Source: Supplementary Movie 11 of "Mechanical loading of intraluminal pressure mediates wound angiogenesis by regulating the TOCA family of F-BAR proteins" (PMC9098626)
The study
The authors cut blood vessels in living zebrafish and film their repair, asking how mechanical forces from blood flow act on the cut ends upstream and downstream of flow.

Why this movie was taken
It is part of the description of blood movement inside cut vessels. In a 3-day-old Tg(fli1a:Myr-EGFP) larva, one arterial intersegmental vessel (aISV), whose upstream part connects to the dorsal aorta, was cut by laser. A few hours later the heartbeat was stopped with high-dose tricaine, quantum dots (Qdot 655, about 10 nm) were injected, and the drug was washed out so the heart could restart. Imaging began before circulation resumed. Green is membrane-tagged EGFP in endothelial cells; blue is Qdots, which mark the vessel lumen. The left panel appears to be the merge and the right panel Qdots alone. Frames are confocal z-projections; the clock (hr:min:sec.msec) runs from 0 to 10 min. Scale bar 10 µm. Structures are not labelled in the frames.

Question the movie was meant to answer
Does the Qdot signal change in the vessels during the recording, and if so where, when and how fast?

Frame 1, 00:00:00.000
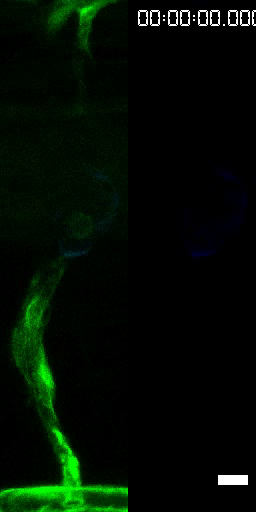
The endothelium here forms an arterial intersegmental vessel, which in an intact 3-day larva carries blood dorsally from the aorta to the dorsal longitudinal vessel. The cut has split it. Myr-EGFP outlines the upstream stump, still joined to the dorsal aorta at its base and reaching roughly 75 µm toward the wound. Dorsally, a short, thin endothelial process hangs from what is probably the dorsal longitudinal vessel, and no continuous endothelium bridges the gap.

With its outlet lost, the upstream stump should be a dead end, exposed to aortic pressure but with little or no through-flow. Qdots are small enough to travel with plasma, so they test whether plasma enters this stump when the heart restarts, and how far toward the tip it gets. Entry would also mean that the stump has an open lumen.

At this moment neither the aorta nor the stump contains detectable Qdot signal, consistent with circulation not yet having delivered tracer here. The stump is broad along its middle and narrower near the aorta, with membrane along both sides, so a lumen is plausible but unproven. The faint arc in the Qdot channel lies beyond the tip, outside the endothelium; it is probably autofluorescence from laser-damaged tissue, though leaked tracer cannot be excluded.

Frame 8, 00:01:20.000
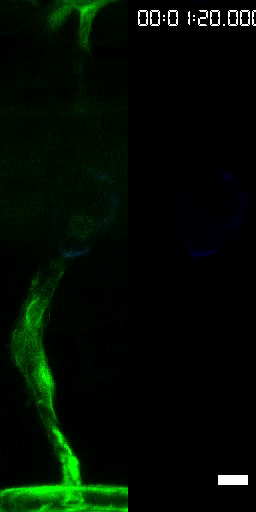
The heart has not yet delivered tracer-bearing plasma to this segment: after 80 s, neither the aorta nor the upstream stump contains detectable Qdots. Because the aorta itself is still empty of signal, the dark stump says nothing yet about whether its lumen is open or blocked. This stretch therefore serves as the pre-circulation baseline.

The endothelium holds its shape, with the broad middle and narrower aortic end keeping their width, so there is no sign of the stump being inflated by returning pressure. The one small change is a Myr-EGFP spot that appears by about 1 min just below the broad region and is still there, fainter, at 1:20. It is probably a vesicle or small membrane fold, though a shift in focus could also reveal it.

The arc beyond the tip keeps its form and position with no tracer arriving, which favours autofluorescent damaged tissue over ongoing leakage.

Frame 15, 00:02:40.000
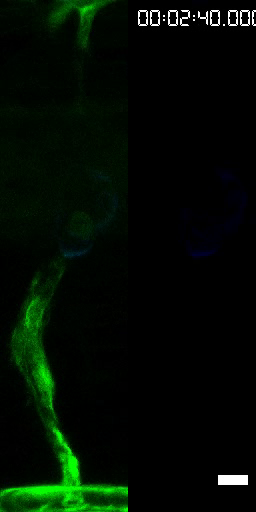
Tracer-bearing plasma still has not reached this segment: at 2:40 the aorta and the upstream stump remain without detectable Qdots. With no signal in the aorta, delivery is still the missing step, so the stump's patency remains untested. The stump keeps its calibre and its tip does not advance, so the endothelium shows no sign of filling or of net migration over these 80 s.

The downstream side changes slightly. A fine endothelial filament about 4 µm long, which projected from the end of the hanging dorsal process and had begun to fade by 1:20, is almost lost by 2:20. A retracting filopodium would do this, but the dorsal Myr-EGFP is also dimming steadily, so loss of focus or bleaching may contribute.

The Myr-EGFP spot in the upstream stump shifts roughly 2 µm away from the aorta by 2:00 and can no longer be distinguished by 2:20. Such slow, short travel fits a vesicle or membrane fold within an endothelial cell, though drift in stagnant luminal fluid or a focus change could look similar. It is not evidence of restored flow.

Beyond the tip, the arc is unchanged, and the faint round body it partly encloses persists, probably a damaged cell or debris left by the cut.

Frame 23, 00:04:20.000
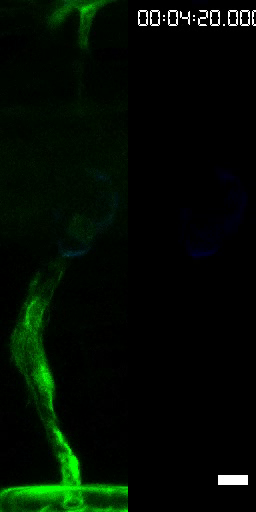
The circulation is probably restarting: the vessel walls now move, although no tracer has arrived. Between 4:00 and 4:20 the far wall of the aorta, still until 3:40, moves away from the near wall by nearly 1 µm, and the opening of the stump into the aorta shifts with it. In the same 20 s the lowest 10-12 µm of the stump widens by roughly 0.4 µm, about 5%. The rest of the stump does not shift with the aorta, so this is not whole-field drift. Returning blood pressure inflating the aorta and the base of its side branch is the likeliest cause, though pressure and heartbeat are not recorded and a small tissue movement could contribute.

Neither the aorta nor the upstream stump contains detectable Qdots at 4:20, so pressure seems to return here slightly before labelled plasma. The dark stump therefore still says nothing about blockage. The stump beyond its base keeps its calibre, and its tip does not extend toward the dorsal process.

A Myr-EGFP spot is visible again just below the broad region at 3:00 and then fades, so a membrane fold or vesicle passing in and out of focus now seems likelier than steady transport. Beyond the tip, the round body looks slightly less regular, but it is too dim to be sure.

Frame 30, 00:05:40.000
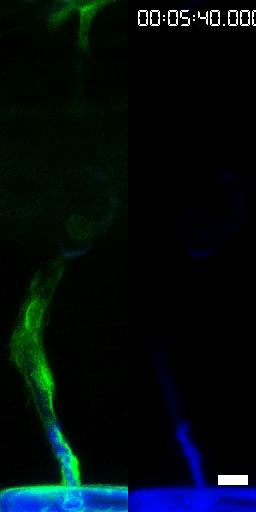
The heart has resumed delivering plasma, and plasma-borne Qdots are now moving slowly into the stump. The aorta lights up across its visible length between 4:20 and 4:40, while the stump is still dark. Qdots then reach 20-25 µm up the stump by 5:00, 35-40 µm by 5:20 and about 50 µm, very faintly, by 5:40. The lumen is therefore open at least that far.

The visible front advances at about 1 µm/s at first and 0.6-0.7 µm/s later. Red cells in intact aISVs peak at about 0.8-1.2 mm/s at this age (PMC9251365), roughly a thousand times faster. This suits a dead end, where 10 nm particles spread by diffusion, perhaps helped by pulsatile mixing. The aorta also brightens at first, so the front partly reflects detection threshold. Meanwhile a vessel beside the dorsal process gains faint tracer by 5:20, about 40 s after the aorta, which fits delivery through neighbouring intact vessels.

Signal drops abruptly 20-25 µm up, perhaps at a narrowing or partial barrier. The widened aorta and the slightly widened base of the stump keep their new calibre, as sustained pressure would maintain, but the broad region beyond shows no clear distension and the tip does not move. The distal stump remains dark, and the arc beyond the tip does not brighten, further favouring autofluorescence.

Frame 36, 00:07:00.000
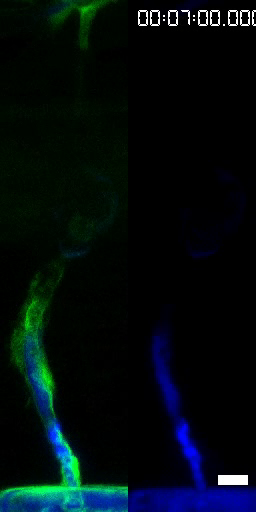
Plasma-borne Qdots keep accumulating in the stump, mostly in lumen already reached. The middle segment, about 20 to 50 µm from the aorta, brightens several-fold from 5:40 to 7:00 along its whole length, while the visible limit slows, advancing only about 10 µm in 80 s, to roughly 55-58 µm with a trace beyond. Particles this small should diffuse across 30 µm in tens of seconds, so entry past the step near 20-25 µm is probably rate-limiting, which strengthens the case for a narrowing there.

The aorta dims by about a third while the proximal stump, still rising at first, stays bright, as expected if circulation dilutes the first tracer bolus and the poorly flushed stump retains it. Tracer in the vessel beside the dorsal process roughly doubles, but the hanging process itself remains dark, so it has no detectable open connection to that plasma.

The distal 15-20 µm is still largely unlabelled, perhaps because its lumen narrows or closes. The endothelium keeps its calibre, including the slightly widened base, and no tracer appears beyond the tip.

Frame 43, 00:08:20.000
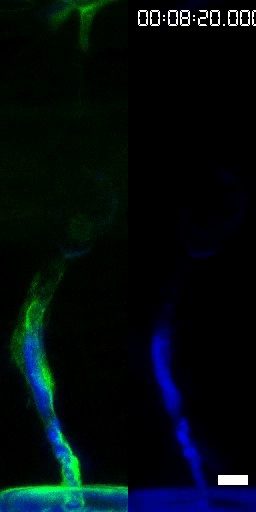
The stump's two tracer compartments are now evening out. Between 7:00 and 8:20 the middle segment keeps brightening while the proximal 20 µm dims, so the abrupt step largely disappears, although the Qdot column is still pinched 20-25 µm up. This fits a narrow but open connection that delays Qdot passage rather than blocking it.

The aorta also dims slightly, so the proximal stump is probably losing tracer both ways: deeper into the dead end and back to increasingly dilute aortic plasma.

The bright column still ends near 53-56 µm, but the faint haze beyond it now reaches roughly 64 µm, with a trace at the tip from about 8:00. This weakens the idea of complete closure there and favours a thin distal lumen filling slowly, though scattered light may contribute.

A second haze lies outside the endothelium, along one side of the proximal stump. It grows while the adjacent lumen dims, and the opposite side hardly changes, so simple scatter explains it poorly. Some tracer may be seeping into the tissue there, or may lie in out-of-focus tissue. The arc beyond the tip stays unchanged, so no leak is evident at the cut end. The endothelium neither widens further nor extends.

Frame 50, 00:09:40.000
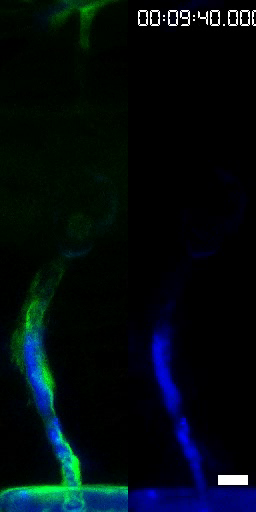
Tracer movement in the stump is now approaching a plateau, with the last visible change at its distal end. Between 8:20 and 9:40 the middle segment brightens by only about 10% and the proximal stump changes little, while the faint haze beyond 53 µm extends to about 70 µm, close to the tip. At 50-65 µm this haze follows the endothelial tube and is brighter than its flanks, which supports a thin distal lumen that is open, or nearly so; nearer the tip it is no brighter than the haze beside the filled lumen, so scatter remains possible.

The bright column is still pinched 20-25 µm up and still falls away near 53-56 µm. Freely diffusing 10 nm particles should even out over this length within minutes, so the persistent distal drop probably reflects a smaller lumen volume or restricted exchange. The stump remains brighter than the aorta without dimming over this interval. Continuing washout is therefore not seen; red cells, which take up part of the aortic volume but cannot be made out in the stump, could keep the aortic signal lower.

The endothelium neither dilates further nor advances. Qdots do not visibly spill past the tip, though the one-sided haze beside the proximal stump persists and grows slightly. The stump still behaves as a closed-ended, poorly flushed branch.

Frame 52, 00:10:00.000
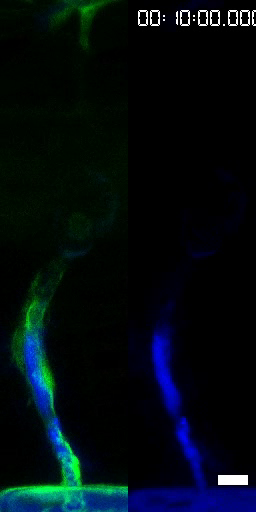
The stump has reached a near-steady state: over these last 20 s the Qdot column keeps its brightness, its pinch 20-25 µm up and its drop near 53-56 µm, and the distal haze does not clearly extend. The aorta's contents do change: a bright Qdot spot present at 9:40 is gone, and darker streaks lie elsewhere in the lumen, perhaps blood cells excluding tracer. Such patches have differed from one time point to the next since the tracer arrived, which fits continuing flow in the aorta, in contrast with the static stump.

Over the whole movie, the aorta and the base of the stump widened slightly by 4:20, the aorta filled between 4:20 and 4:40, then Qdots entered the stump from its aortic end, reaching about 50 µm within roughly a minute and creeping faintly toward the tip over the next four. Plasma therefore communicates with the upstream stump but does not visibly flow through it. The early widening, of roughly 0.4 µm at the base, is the one sign that returning pressure reaches the stump wall. It stays confined to the proximal 10-15 µm, pressure itself is not measured, and the stump does not elongate within these 10 minutes.

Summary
Endothelial cells of the cut aISV form a stump about 75 µm long, still joined to the dorsal aorta but with no visible connection across the wound. Lacking an outlet, it should receive plasma without through-flow. Until 4:20 neither aorta nor stump contained detectable Qdots, so the dark stump said nothing about patency. Between 4:00 and 4:20, before tracer appeared, the aorta widened by nearly 1 µm and the base of the stump by about 0.4 µm, probably as blood pressure returned, although neither the heart nor pressure is recorded. Plasma-borne Qdots filled the aorta between 4:20 and 4:40 and entered the stump from its base, reaching 20-25 µm by 5:00 and faintly 50 µm by 5:40. The middle segment then brightened, mostly before 8:20, while the aorta dimmed. A weak haze crept to about 70 µm by 9:40, and the distribution was nearly steady by 10:00. Slow, graded filling fits diffusion, perhaps with some pulsatile mixing, in a poorly flushed dead end. The basal widening persisted, but the rest of the stump did not clearly distend and its tip did not elongate.

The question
Yes: the movie clearly answers where and when the Qdot signal changes. The aorta is dark at 4:20 and filled at 4:40, so its filling takes no more than one 20 s interval. The stump follows, to 20-25 µm at 5:00, 35-40 µm at 5:20 and about 50 µm at 5:40, a visible front of roughly 0.6-1 µm/s. The front then slows, and the first trace at the tip, at 8:00-8:20, gives an average of about 0.3 µm/s from aorta to tip. The middle segment fills mainly from 5:40 to 8:20; beyond 53-56 µm only haze appears. A vessel beside the dorsal process gains faint tracer from 5:20. Speed is answered partly, because detection threshold, 20 s sampling and a changing aortic concentration affect the apparent front. Distal filling is uncertain because of possible scatter. Nothing shows clear leakage past the tip, though a faint haze grows in tissue on one side of the proximal stump.

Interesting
Vessel walls moved before tracer came. The aorta and the lowest 10-15 µm of the stump widened by 4:20, then held. Returning pressure may reach the dead end before much plasma exchanges. Confidence is moderate, since the step is small and rests on wall outlines; fast imaging of wall pulsation, or stopping the heart again, would test it.

Qdots stepped down sharply 20-25 µm up at 5:40 and the column stayed pinched there. The lumen may narrow at an endothelial junction or around a trapped blood cell. I am fairly confident of delayed exchange, less so of its cause. Junction and erythrocyte reporters, with photobleaching recovery of a luminal dye, would test this.

The bright column ends near 53-56 µm although endothelium continues to about 75 µm. The distal lumen may be thin or collapsed, perhaps where cells are resealing the wound. Confidence is moderate; high-resolution optical sections or electron microscopy would distinguish a thin lumen from scatter.

The dorsal process stayed dark despite faint tracer in a vessel beside it, and its fine filament, visible at 0:00, was almost lost by 2:20. The downstream end may be unlumenized, with a retracting filopodium. Confidence is low, since the dorsal endothelium dims steadily through the movie. Longer imaging with an actin reporter and brighter tracer would help.

